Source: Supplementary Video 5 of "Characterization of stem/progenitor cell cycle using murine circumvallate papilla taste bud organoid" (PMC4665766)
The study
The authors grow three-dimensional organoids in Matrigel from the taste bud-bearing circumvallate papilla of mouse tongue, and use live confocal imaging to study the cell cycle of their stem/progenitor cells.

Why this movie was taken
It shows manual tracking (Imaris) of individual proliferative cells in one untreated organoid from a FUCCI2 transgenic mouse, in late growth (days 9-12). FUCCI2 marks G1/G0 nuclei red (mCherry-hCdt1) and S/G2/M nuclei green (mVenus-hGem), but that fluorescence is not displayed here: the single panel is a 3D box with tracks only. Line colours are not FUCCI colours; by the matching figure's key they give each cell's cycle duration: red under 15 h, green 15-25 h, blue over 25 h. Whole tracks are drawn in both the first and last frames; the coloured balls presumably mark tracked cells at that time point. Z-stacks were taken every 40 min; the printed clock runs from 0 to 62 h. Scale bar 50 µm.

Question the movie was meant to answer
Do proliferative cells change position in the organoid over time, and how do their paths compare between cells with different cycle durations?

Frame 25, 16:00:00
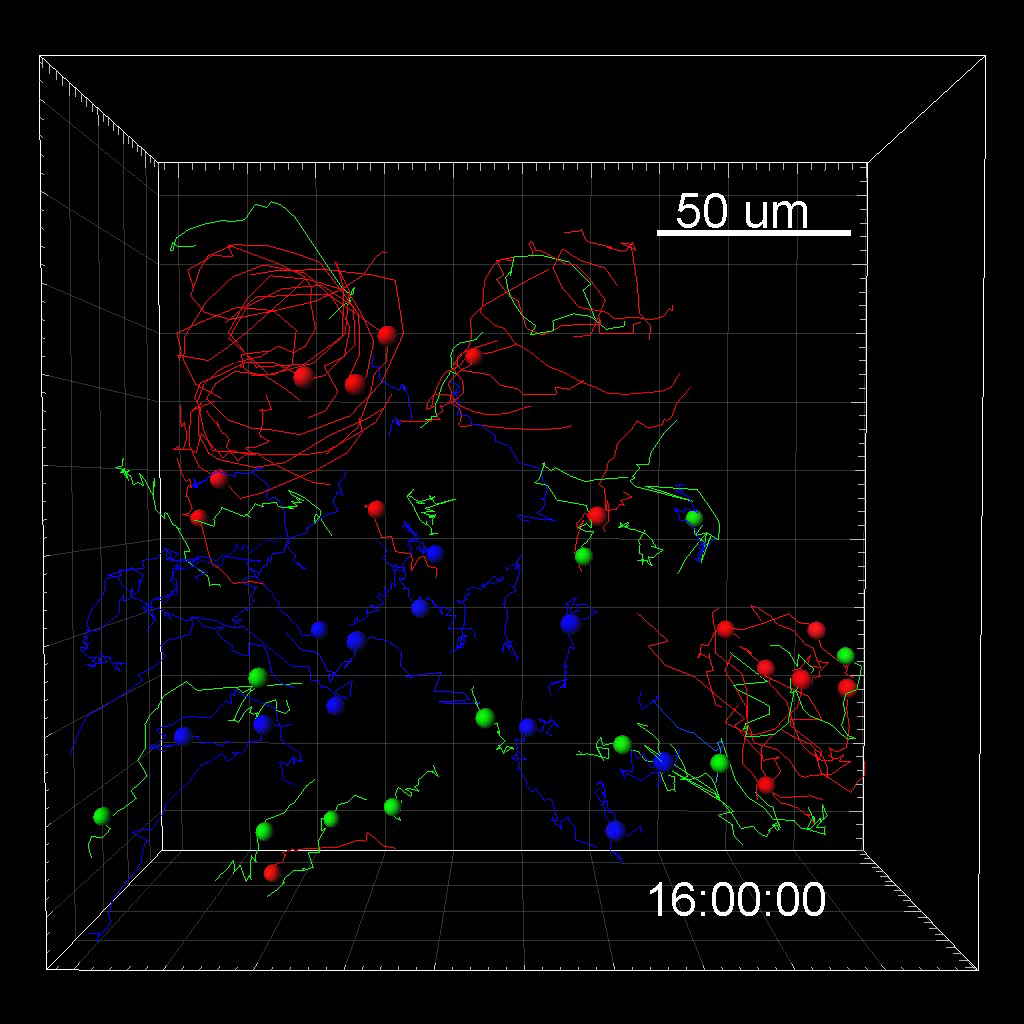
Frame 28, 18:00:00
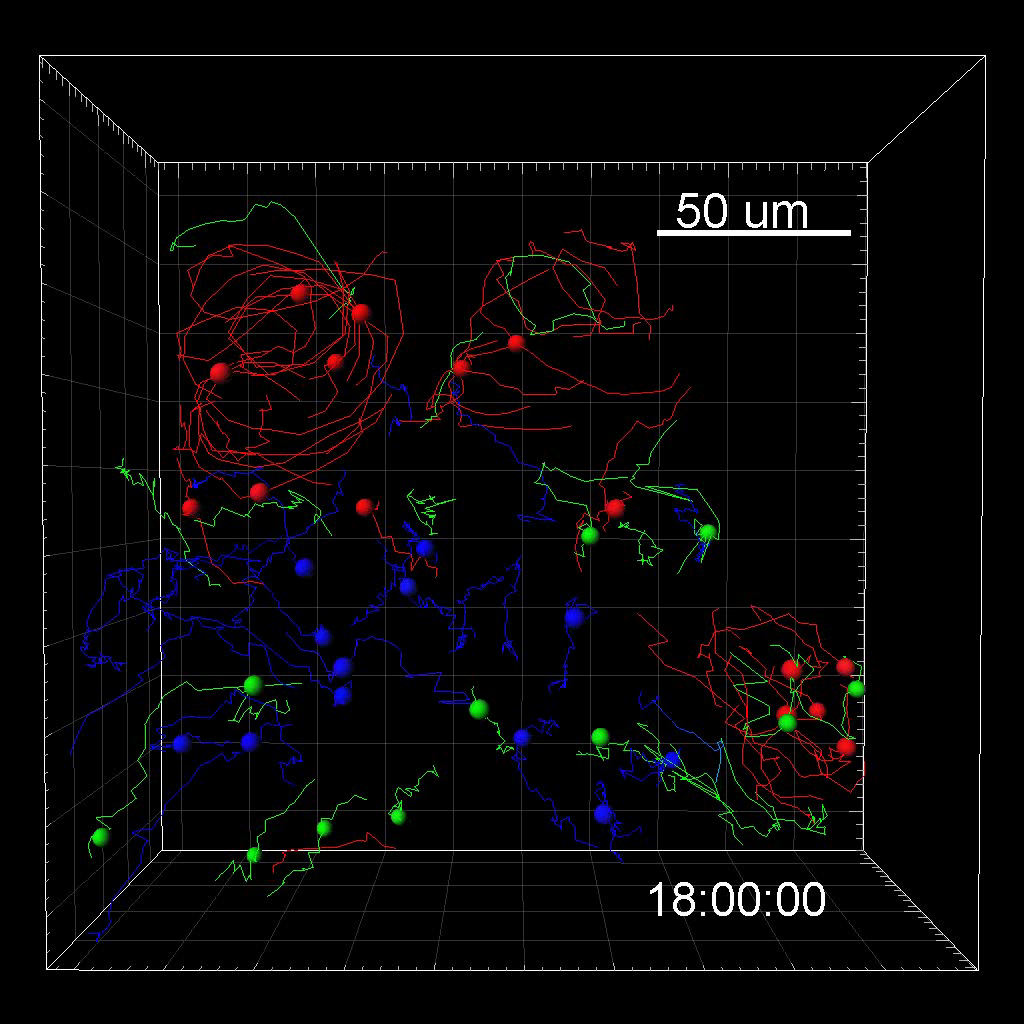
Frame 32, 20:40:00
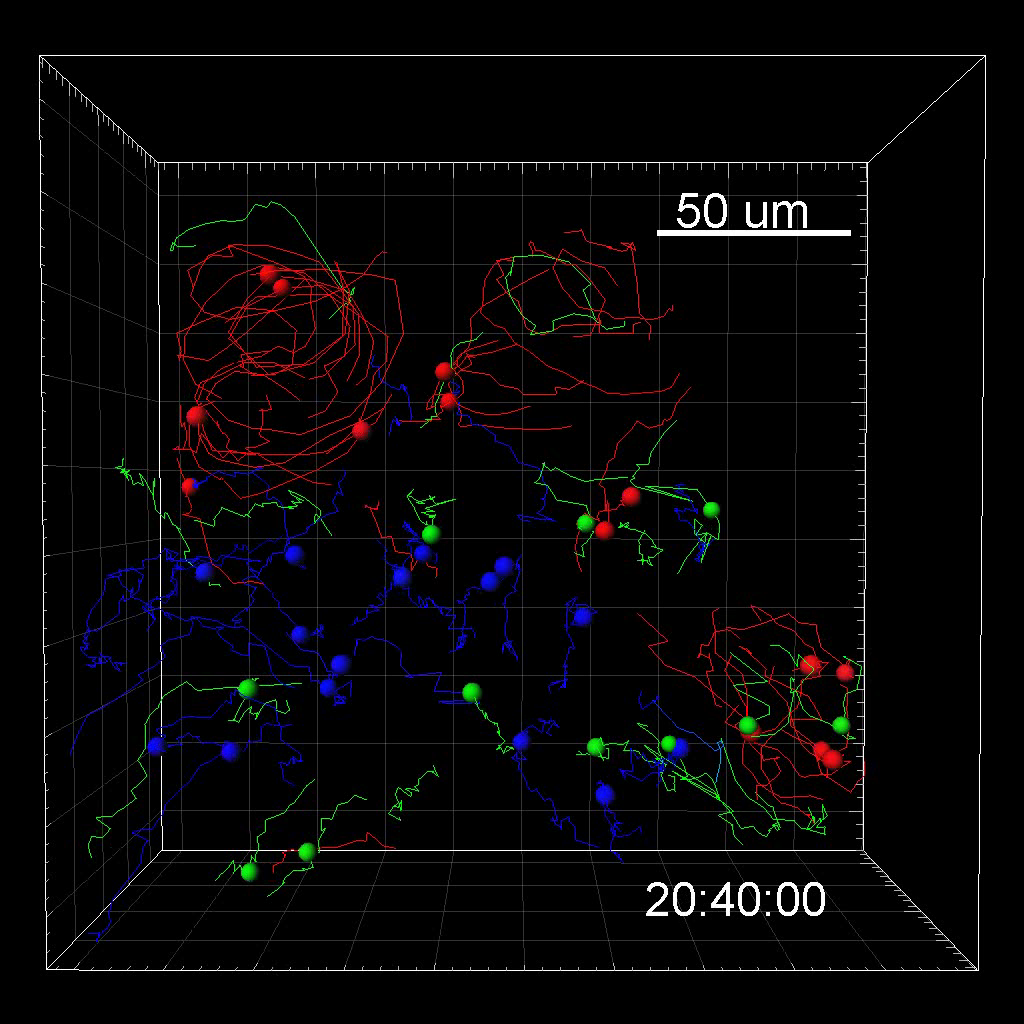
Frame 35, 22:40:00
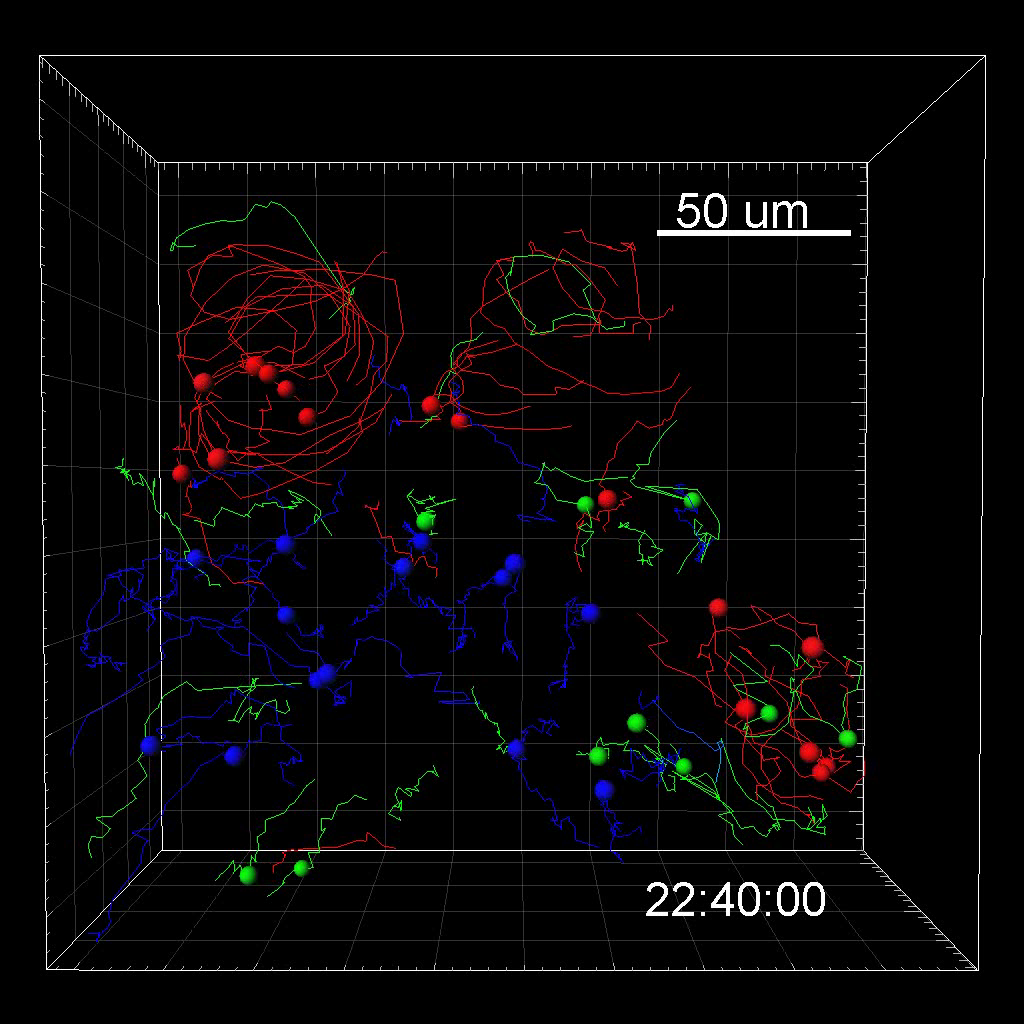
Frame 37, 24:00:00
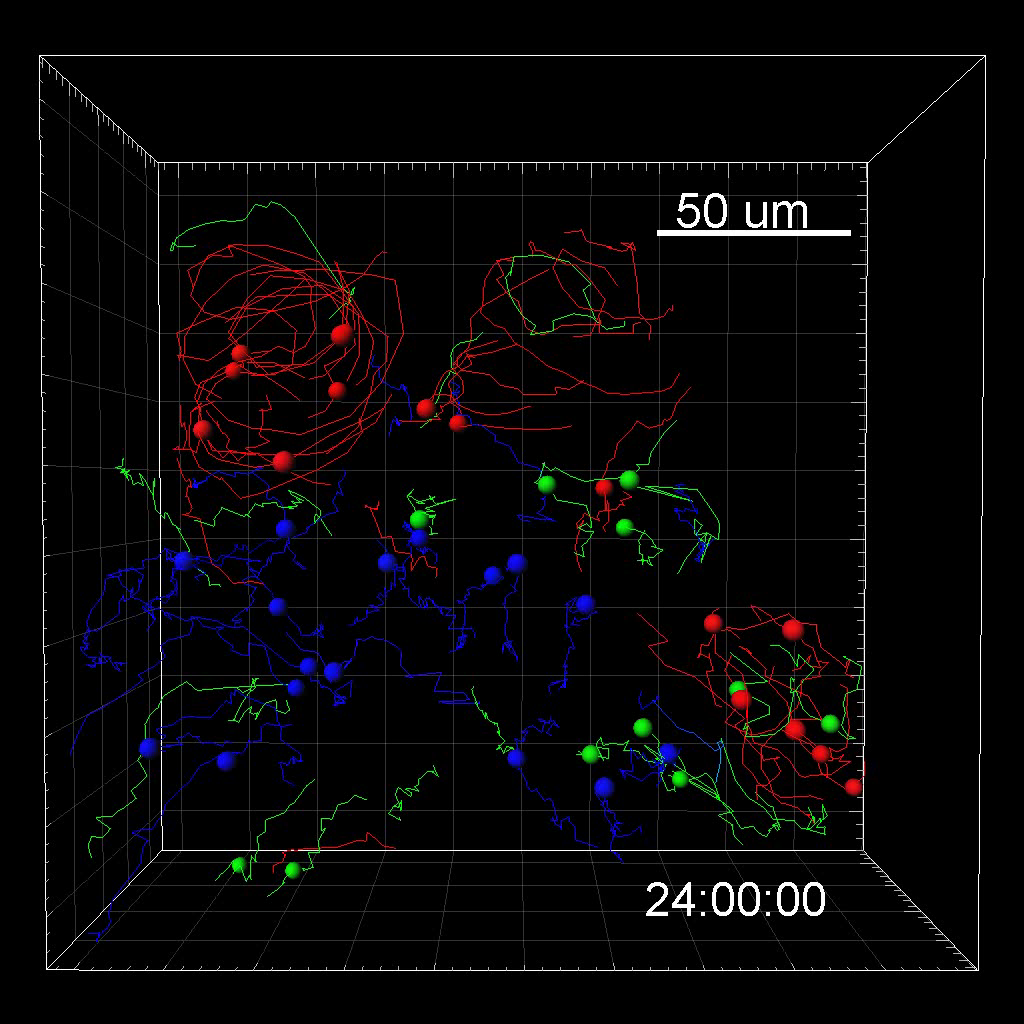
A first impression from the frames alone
Cell-cycle length is divided into territories, with short cycles in the buds. Seen: most tracks under 15 h lie on three marginal buds, while tracks over 25 h lie mainly over the body. The 15-25 h class occurs in both and circulates when in a bud. The background does not predict this regional division. Inference: buds may be a niche with better matrix contact, nutrients or growth-factor access. Cells carried around repeatedly would also experience an averaged environment. Manual selection could exaggerate the pattern.

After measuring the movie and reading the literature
Buds divide faster: already the paper's own result
In one tongue-tissue organoid, 24 of 31 tracked cells in three bulging buds had short division cycles against 4 of 40 tracked elsewhere, but the authors already plotted and tested this, and nearly all of the organoid's lower half was left untracked.

Taste bud organoids grow as a sphere with bulging buds. The question is whether dividing cells in the buds cycle faster. Two tests that a general claim needs, complete tracking and other organoids, cannot be run from these files; what follows concerns one organoid and its tracked cells.

In that sample the pattern is clear. Short-cycle tracks are 24 of 31 in the three looped buds and 4 of 40 elsewhere; long-cycle tracks are 1 of 31 and 21 of 40. Shrinking the bud borders by 40 pixels raises the short-cycle tracks outside to 11, but long-cycle tracks in buds stay at 1 or 2 in all settings tried. A nearest-neighbour test without borders agrees. The two slower buds are also mostly short-cycling, which argues against fast circulation as the sole cause (inference).

The first reader worried about manual selection. I matched the tracks to the fluorescence of the same organoid in Movie 4a; the match is sharp and is lost at wrong times, and upper and lower tracks agree when fitted separately. The top buds are greener than the tracked mid-body in four of four time windows, so selection alone is unlikely to have made the difference. But two measurements go the other way. The right bud is no greener than the mid-body by the end. And the left edge, mostly untracked, is about as green as the top buds or greener, while only 6 of 239 green nuclei in the lower part had a tracked ball nearby, against 35 of 88 in the top buds. Green share mixes cycle length with the fraction of cells cycling, so cycle lengths in the untracked part are simply unknown. A map of the whole organoid has not been shown.

The finding is not new. The paper states it in Results and Discussion and plots it from these tracks in Figure 7b, with speed in 7c and 7d. Supplementary Figures 6-8 give pooled durations, examples and parent-daughter data, none by region.

Cause is untested. Better access to matrix, nutrients or growth factors is the first reader's inference; short-cycle progenitors and long-cycle stem cells is the paper's. Shared lineage within a bud remains possible: sister cycles correlate in intestinal organoids, though parent and daughter cycles look loosely related here. Enriched proliferation in mammary tips is a known parallel.

What remains is a caution: track the lower half, and other organoids, before calling this a rule.

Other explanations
1. Manual selection exaggerates the split (about 50% contributory, under 20% the whole cause). For: very uneven coverage, 6 of 239 in the lower part. Against: top buds are greener than tracked mid-body without using tracks.
2. Fast cells lost before a long cycle finishes (about 30% contributory). For: fastest motion in the upper-left bud, 40-min sampling. Against: it cannot create short cycles or remove them from the slow body.
3. Time rather than place (about 10%). For: mVenus falls through the movie (Fig. 5f). Against: bud tracks start later (median frame 35 v 21.5) yet are shorter.
4. Circulation averages the environment (about 10% as main cause). For: speed and duration correlate (Fig. 7d). Against: upper-right and right buds move at half the upper-left's speed yet hold 7 of 8 and 7 of 11 red. No perturbation.
5. Shared lineage within a bud (about 25% contributory). For: sister cycles correlate (R = 0.80) in intestinal organoids (PMC9708068). Against: Supplementary Fig. 8a shows no obvious tight parent-daughter match in these organoids (by eye). Not testable here, since FUCCI2 is lost at mitosis.

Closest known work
Nearest: PMC4665766 (source, opened): the same finding on the same tracks, plotted and tested. Left as new: only the coverage measurement (6 of 239 lower green peaks tracked) and the regional green-share check, which are cautions, not biology. 
PMC10300433 (opened, passages): embryonic mammary gland, proliferation enriched in tips, cell cycle activity and motility changing together; different organ, green share rather than single-cell cycle length. 
PMC9708068 (opened, passages): all cells tracked in intestinal organoid crypts; proliferation near the crypt bottom, sister cycles correlated; no bud/body duration classes. 
Sullivan et al. (fast and slow taste progenitors in vivo): known only through the source's citation, not opened.

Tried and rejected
Automatic durations instead of colour class: rejected, links break or fuse in buds. Turn counts: dominated by jitter. Time left in the movie as the cause: rejected. Wrong-time registration and wrong-time coverage controls: both fall, as they should. Blue-only registration: same position but weaker score, 17, so individual blue cells map less surely. Went against my reading: right bud late in the movie, and the green left edge.

